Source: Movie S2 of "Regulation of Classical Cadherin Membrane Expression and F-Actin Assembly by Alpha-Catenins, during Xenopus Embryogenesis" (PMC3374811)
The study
The authors deplete two alpha-catenins, α-E-catenin and α-N-catenin (αNC), in Xenopus laevis embryos with antisense oligos or morpholinos, and test what each does for cadherins at the cell surface, F-actin and tissue movements. αNC is expressed in the neural ectoderm.

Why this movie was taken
It belongs to the tests of αNC in the neural plate, and includes a control for the specificity of the morpholino. Three whole living embryos are filmed side by side in one field, in colour with no fluorescent marker visible. Left: uninjected control. Middle: 20 ng of αNC morpholino injected into each dorsal animal cell at the 8-cell stage; descendants of these cells enter the neural ectoderm. Right: the same morpholino injection, followed by αNC mRNA that the morpholino does not recognise. The matching figure gives 5 min between frames; the file has 31 frames. No clock or scale bar is shown, and the starting stage is not stated.

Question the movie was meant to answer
How do neurulation movements compare over time in the uninjected, morpholino-injected and morpholino-plus-mRNA embryos?

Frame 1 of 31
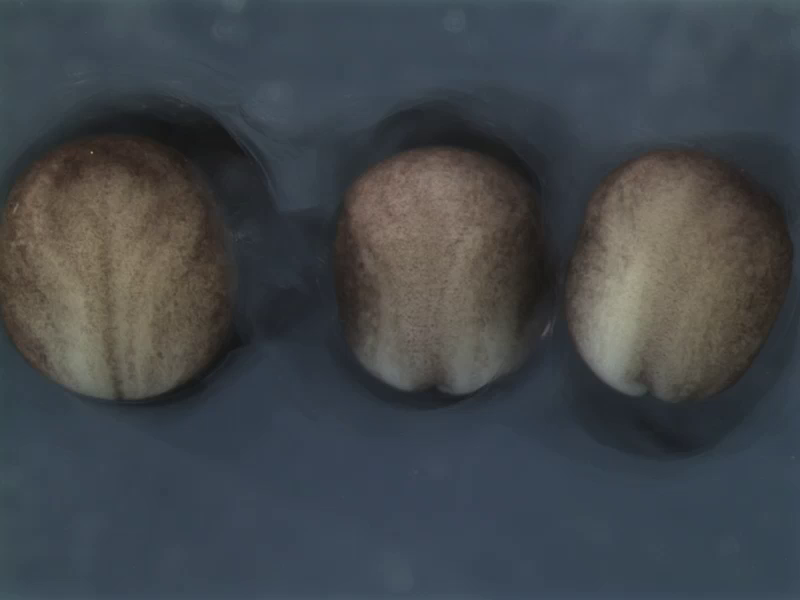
These three Xenopus embryos are at about the start of neurulation, when the dorsal ectoderm must turn from a flat neural plate into a tube. Normally, deeper neural cells intercalate toward the midline, narrowing and lengthening the plate, while superficial cells constrict their apices and bend it, so that folds rise at its edges and meet. Apical constriction needs actomyosin tension to pass between cells through cadherin junctions; α-catenin links cadherin–β-catenin complexes to F-actin. The movie tests whether neural αNC is needed for that coupling, and whether morpholino-resistant mRNA restores it.

All three plates are still open, seen dorsally with the blastopore end marked by a notch or the end of the midline groove. Contrast comes from natural melanin, which sits under the apical surface and concentrates as apices shrink. The uninjected embryo already has a dark midline line along most of its plate, consistent with a neural groove, and faint plate borders. The morphant's plate looks broad and flat, with no comparable line and a wider notch at the blastopore. The mRNA-injected embryo also lacks a clear groove, but it is tilted, so its plate is harder to judge. The injected embryos may simply be slightly younger or delayed; only their later movements can separate delay from failure.

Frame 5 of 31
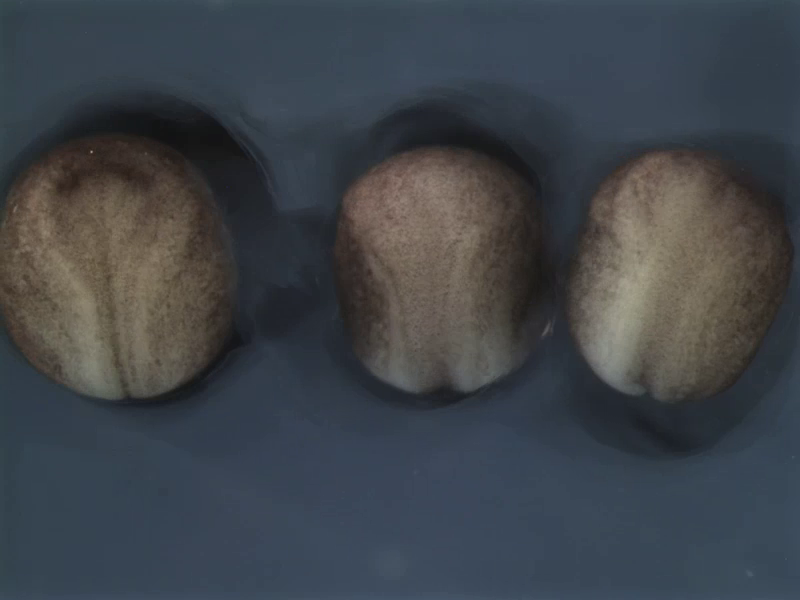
Over these 20 min the uninjected embryo moves from a shallow plate to clear folding. Its neural folds sharpen into ridges and draw toward the midline groove, closest in the trunk and still far apart in the head, so the plate takes on a keyhole outline. The pigmented crescent at the front of the plate darkens steadily, consistent with cells there shrinking their apices and concentrating melanin, though shading from a rising anterior fold would add to it. Convergence of neural cells probably narrows the trunk as well. The epidermis moves inward too, but whether it pushes is disputed: in other Xenopus embryos it was drawn along by the neural plate (PMC9340557).

The morphant is not inert: faint ridges now mark its plate borders, and its trunk plate has already narrowed by a little under a tenth, so some shaping begins without normal αNC levels. But the plate between the ridges stays broad, with no midline groove or dark anterior crescent. The mRNA-injected embryo's near-side border also sharpens, with darker tissue beside it, but its plate remains open. Delay is still possible in both injected embryos, and rescue cannot yet be judged.

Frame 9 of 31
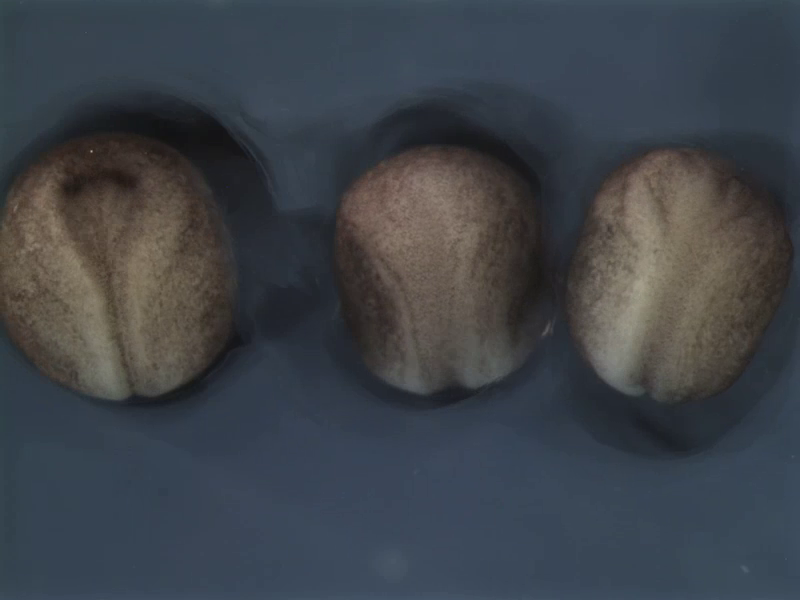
The uninjected embryo is now deepening its brain plate. Over these 20 min the anterior crescent becomes shorter, darker and sharper, and the head folds steepen and move inward, narrowing the keyhole, while the trunk folds close further on the midline. Pigment gathering into a shrinking area favours apical constriction over shading alone, though the overhanging fold must add some shadow. Constricting cells can bend the sheet only if their junctions pass the tension on.

The mRNA-injected embryo folds more clearly in the head: a crease deepens along the inner side of its near-side fold, and a small dark patch with a raised lip beyond it forms across the plate, probably the inner side of the far head fold. That hints at restored, but later, bending.

The morphant's border ridges sharpen, with darker tissue lateral to them, and its trunk plate converges: since the start it has narrowed by about 16% and lengthened by about 12%, with little change in surface area, as cell intercalation would produce. The head plate narrows less. There is still no groove or anterior crescent, so the plate is being reshaped without bending, which is harder to explain by simple delay but does not exclude it.

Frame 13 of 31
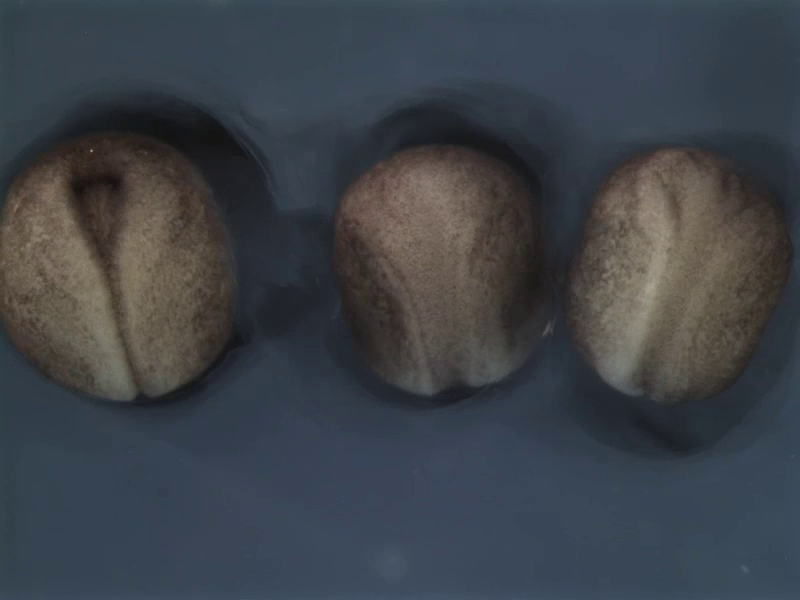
The uninjected embryo is now rolling up its brain plate. Its head folds advance steadily over these 20 min, shrinking the open plate to a narrow wedge and shortening the anterior pigment band by roughly a quarter, while the trunk folds nearly meet. Darkening spreads from that band across the remaining plate, as expected if apical constriction now involves much of the brain floor, although a deepening pit also receives less light. The lateral epidermis follows the folds inward; whether it pushes cannot be told from its movement.

The mRNA-injected embryo continues the bending it began: its near-side head fold sharpens and shifts toward the midline, deepening the crease beside it. Its plate remains much wider than the control's, so any rescue is so far partial or late.

The morphant bends least, but it does not stand still. Its trunk plate keeps converging, to about three quarters of its starting width, while lengthening along the axis, and its head plate narrows more slowly. The plate stays ungrooved and flat. The widening gap from the control is therefore in bending rather than in narrowing, which suggests weak tissue-wide tension, perhaps from poor force transmission at junctions, but cell contraction and junctions are not visible here.

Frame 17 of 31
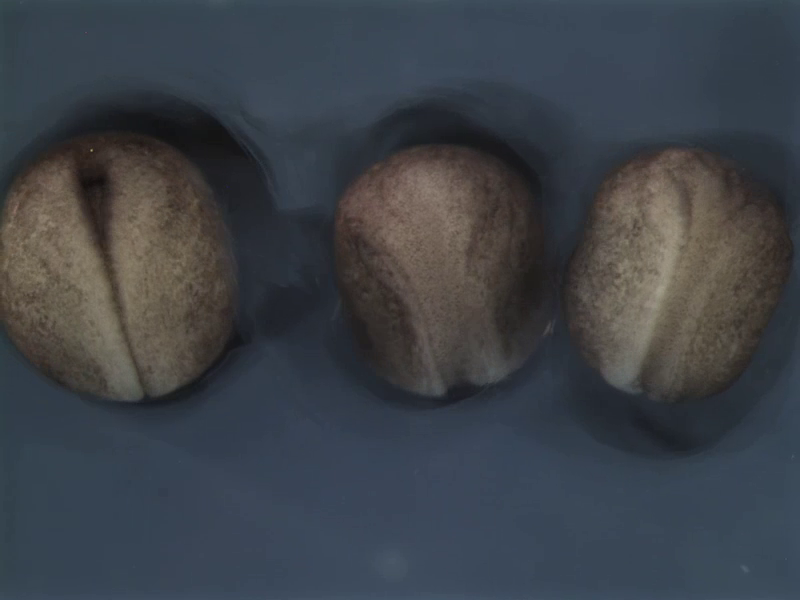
The uninjected embryo is now closing its brain plate from both sides. Its head folds advance steadily, with no pause, and the anterior pigmented edge shortens by roughly another third over these 20 min, leaving a dark slit that joins the nearly shut trunk groove. Continued apical constriction, together with medial movement of the folds, would explain this; fusion itself cannot be confirmed.

The morphant's trunk continues its steady convergence, now giving the plate a waist: it is about two thirds as wide as at the start and over a fifth longer, while the head has lost only about a fifth of its width and no groove appears. Narrowing with lengthening but without bending suggests that αNC loss spares convergent extension. In other Xenopus embryos, this movement is confined to the posterior plate and survives loss of the apical-constriction regulator Shroom3 (PMC9340557). Neural cells, the less heavily targeted mesoderm beneath, or both could drive it here, perhaps helped by residual α-catenin.

In the mRNA-injected embryo, the near-side head fold keeps moving toward the midline as a sharp, creased ridge. The fold is better formed than the morphant's, supporting partial rescue, but the plate remains open and tilt still obscures the far fold.

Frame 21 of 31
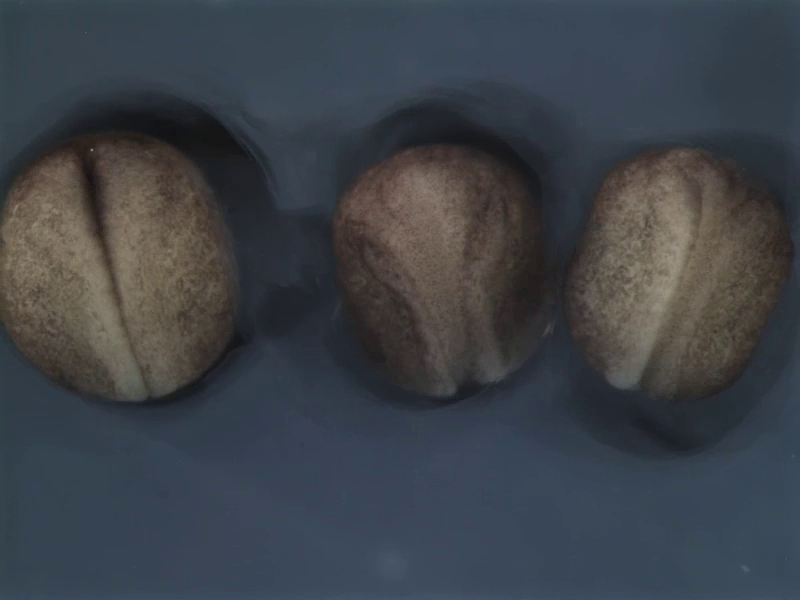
The uninjected embryo is bringing its brain folds together, the last large movement before closure. The anterior pigmented pit, still a visible patch 20 min ago, narrows in each successive frame to a thin dark slit. Its constricted floor is therefore passing out of view between the folds; whether they have fused cannot be seen.

The morphant keeps narrowing its trunk, by about another 15%: both borders edge medially, and the ridges flanking the blastopore notch come closer. The visible surface of the trunk plate now shrinks as it narrows, so some tissue is probably turning inward or contracting, though a curving surface would look the same. Its head plate remains broad, with no midline groove or anterior pigment band. A dark edge sharpens along one border of the head plate, beside darker lateral tissue. This strengthens the case that convergence survives αNC depletion while bending lags, so delay alone fits poorly, though slow progress continues.

The mRNA-injected embryo carries its near-side fold farther across the head, as a smooth, continuous ridge. Mottled tissue beyond a smoother strip beside this ridge may be the far fold or epidermis, so I may have overestimated its open plate earlier. Rescue looks better than partial folding alone suggested, but closure is unproven.

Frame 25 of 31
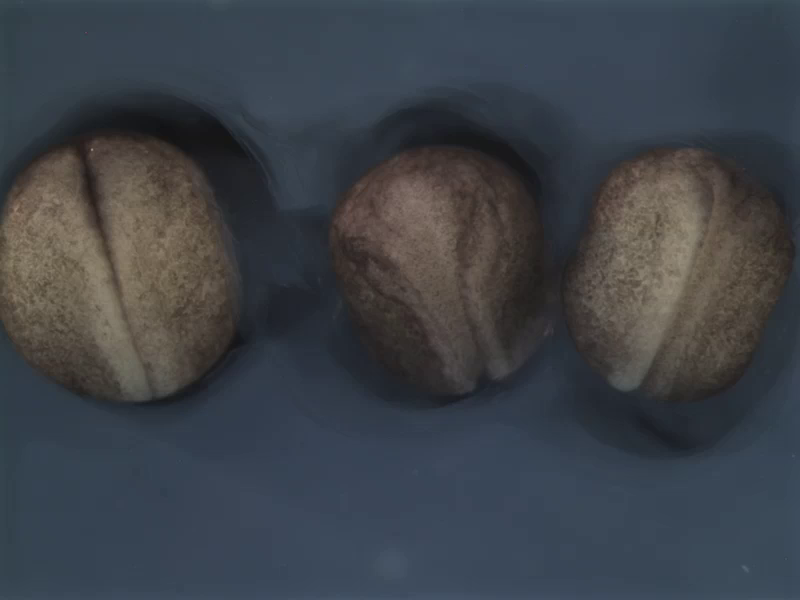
The morphant's trunk is now drawing together from behind. Its two posterior ridges converge steadily over these 20 min, reducing the blastopore gap to a small cleft, and the trunk plate falls to about half its starting width. A sharper crease now extends forward from this cleft along the inner side of one ridge, and lines up with the dark edge along the same border of the head plate. The tissue in it comes mostly from that side of the plate rather than its middle, so it is probably the inner edge of one fold and not a midline hinge. The whole embryo also pitches and swings slightly, which adds to the apparent movement. The head plate stays broad while its borders wrinkle more deeply, perhaps because convergence compresses tissue there that cannot bend coherently. The defect looks graded, with slow folding in the trunk and strong failure in the head.

In the mRNA-injected embryo, the near-side fold advances farther across the head, and the smooth strip beside it narrows until mottled, epidermis-like tissue approaches the crease. This suggests the folds are near apposition, strengthening the case for rescue.

The uninjected embryo only tightens its remaining slit; its major folding movements are nearly complete.

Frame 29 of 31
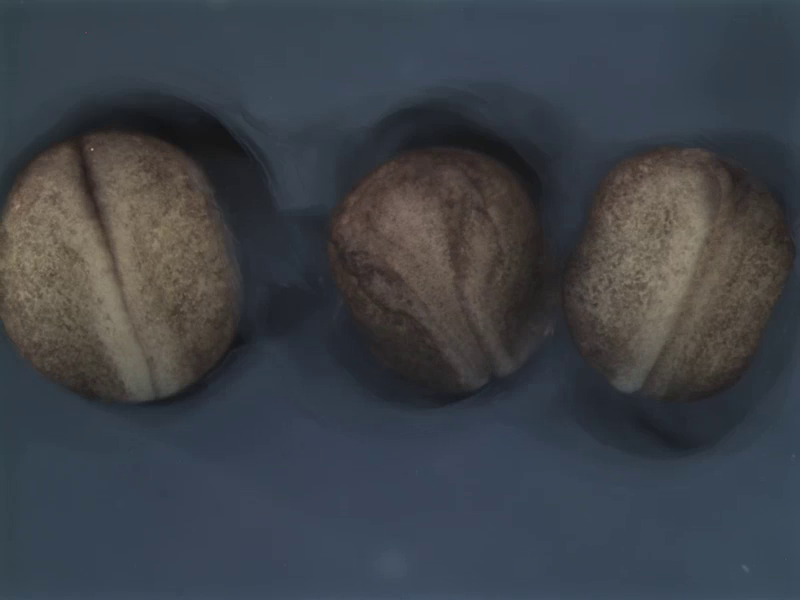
The morphant keeps trying to fold, but the attempt stays uneven. Its posterior ridges press closer over these 20 min, narrowing the blastopore cleft further, and the trunk crease sharpens and takes in tissue from beside it. A dark streak in line with this crease becomes somewhat more distinct in the still-broad head plate. The streak continues the dark edge seen earlier along one plate border, so it lies at the fold and not along the midline. In other Xenopus embryos, constricting hinge cells appear as pigmented lines along the folds (PMC3839891), so αNC-depleted cells there may still contract to some degree, though shading or lateral pigmented tissue drawn inward could look similar. The surrounding sheet barely lifts, and the plate borders only wrinkle more. Weak junctional coupling would fit, but neither junctions nor actin are visible.

The mRNA-injected embryo's near-side fold still advances, though more slowly, leaving a long, narrow seam between fold and mottled tissue that resembles the control's trunk seam. This supports substantial rescue, although tilt hides part of the head. The uninjected embryo is nearly static, with only its fine anterior slit remaining.

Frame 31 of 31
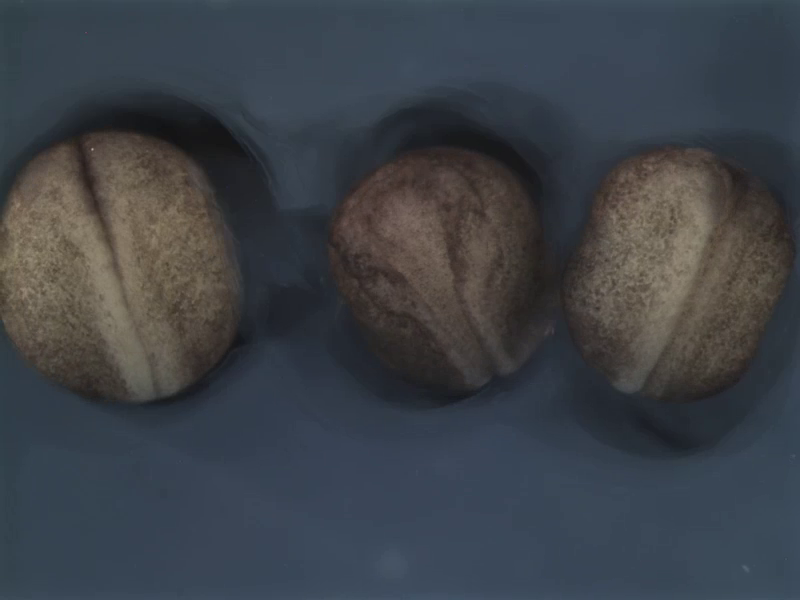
None of the three embryos makes a large movement in these last 10 min, so the differences between them persist. The uninjected embryo holds its folds together along nearly the whole axis, leaving only the fine anterior slit, and the mRNA-injected embryo keeps its long seam while its visible fold still creeps forward. In the morphant, the trunk crease now runs almost unbroken into the dark head streak along the inner side of one fold, but the head plate stays broad and its borders wrinkled.

Across 150 min, the morphant narrowed its trunk to about a third of its starting width and its head to a little over half, without raising head folds that could meet. Simple delay is therefore a poor explanation, although later closure cannot be excluded. Convergence with failed head bending resembles embryos lacking Shroom3, in which the anterior tube fails to close (PMC9340557). The near-complete folding with resistant mRNA argues that αNC loss, rather than an off-target morpholino effect, causes most of the defect. Weak cadherin–actin coupling, preventing apical tension from bending the whole sheet, is the likely mechanism, but this movie shows only tissue shape in one embryo per condition.

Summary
Neurulation turns the flat neural plate into a tube. Neural cells converge toward the midline and lengthen the trunk, and superficial cells constrict their apices; the epidermis moves inward too, though whether it pushes is disputed (PMC9340557). Bending the whole sheet requires actomyosin tension to pass between cells through cadherin–catenin junctions. Only tissue shape and natural pigment are visible here.

The uninjected embryo starts with a shallow midline groove. By 40 min it has raised head folds and gathered pigment into a dark anterior crescent, consistent with apical constriction. By 80 min its trunk is nearly shut and its brain plate is a narrow wedge, and by about 120 min only a fine anterior slit remains.

The αNC morphant forms border ridges by 40 min, and its trunk plate narrows steadily from the start: to about two thirds of its first width by 80 min, half by 120 min and a third by 150 min, lengthening by over a quarter along the axis. The head narrows more slowly and stays broad. A late dark crease along one fold reaches the head, yet no head folds meet.

The mRNA-injected embryo creases its head by 40 min, carries its visible fold across the plate by 80–120 min, and ends with a long seam, still advancing slowly.

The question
The uninjected embryo folds continuously and brings its folds together within about 2 h. The morphant converges throughout but hardly bends, and its head plate remains open and broad at 150 min. The mRNA-injected embryo folds later than the control, but nearly completely. Frames 9 and 17 show the divergence; frames 25 and 31 show that it persists.

The movie answers the comparison clearly for the morphant and partly for the rescue, because tilt hides the far fold. Rescue argues for a specific αNC effect. With one embryo per condition, unknown starting stages and no view of junctions or actin, the movie cannot establish frequency or mechanism, or exclude later morphant closure.

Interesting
First, the morphant's trunk narrows and lengthens while its head plate stays broad. For about 80 min the trunk's surface area changes little, as convergent extension would give. Loss of Shroom3 also spares convergence, prolongs it and leaves the anterior tube open (PMC9340557), and N-cadherin is needed for apical constriction in Xenopus (PMC9010020), so αNC may matter mainly for bending. Alternatively, the trunk may retain more α-catenin or be helped by less depleted mesoderm. I am fairly sure of the difference, unsure of its cause. Cell tracking, lineage tracing of the morpholino and regional α-catenin staining would test this.

Second, a dark crease appears late in the morphant and extends into its head (frames 25–31). It arises from one side of the plate, so it is probably the inner edge of a fold, perhaps with constricting hinge cells, rather than a delayed midline hinge. My confidence in the position is moderate, and low for constriction. Membrane-labelled live imaging and cross-sections would distinguish them.

Third, the morphant's plate borders wrinkle, more deeply on one side. Tissue drawn inward by convergence may be buckling against a plate that does not bend; uneven injection or weakened adhesion could also do this. The wrinkles are clear, the explanation speculative. Laser cuts in the epidermis and a co-injected tracer would help.

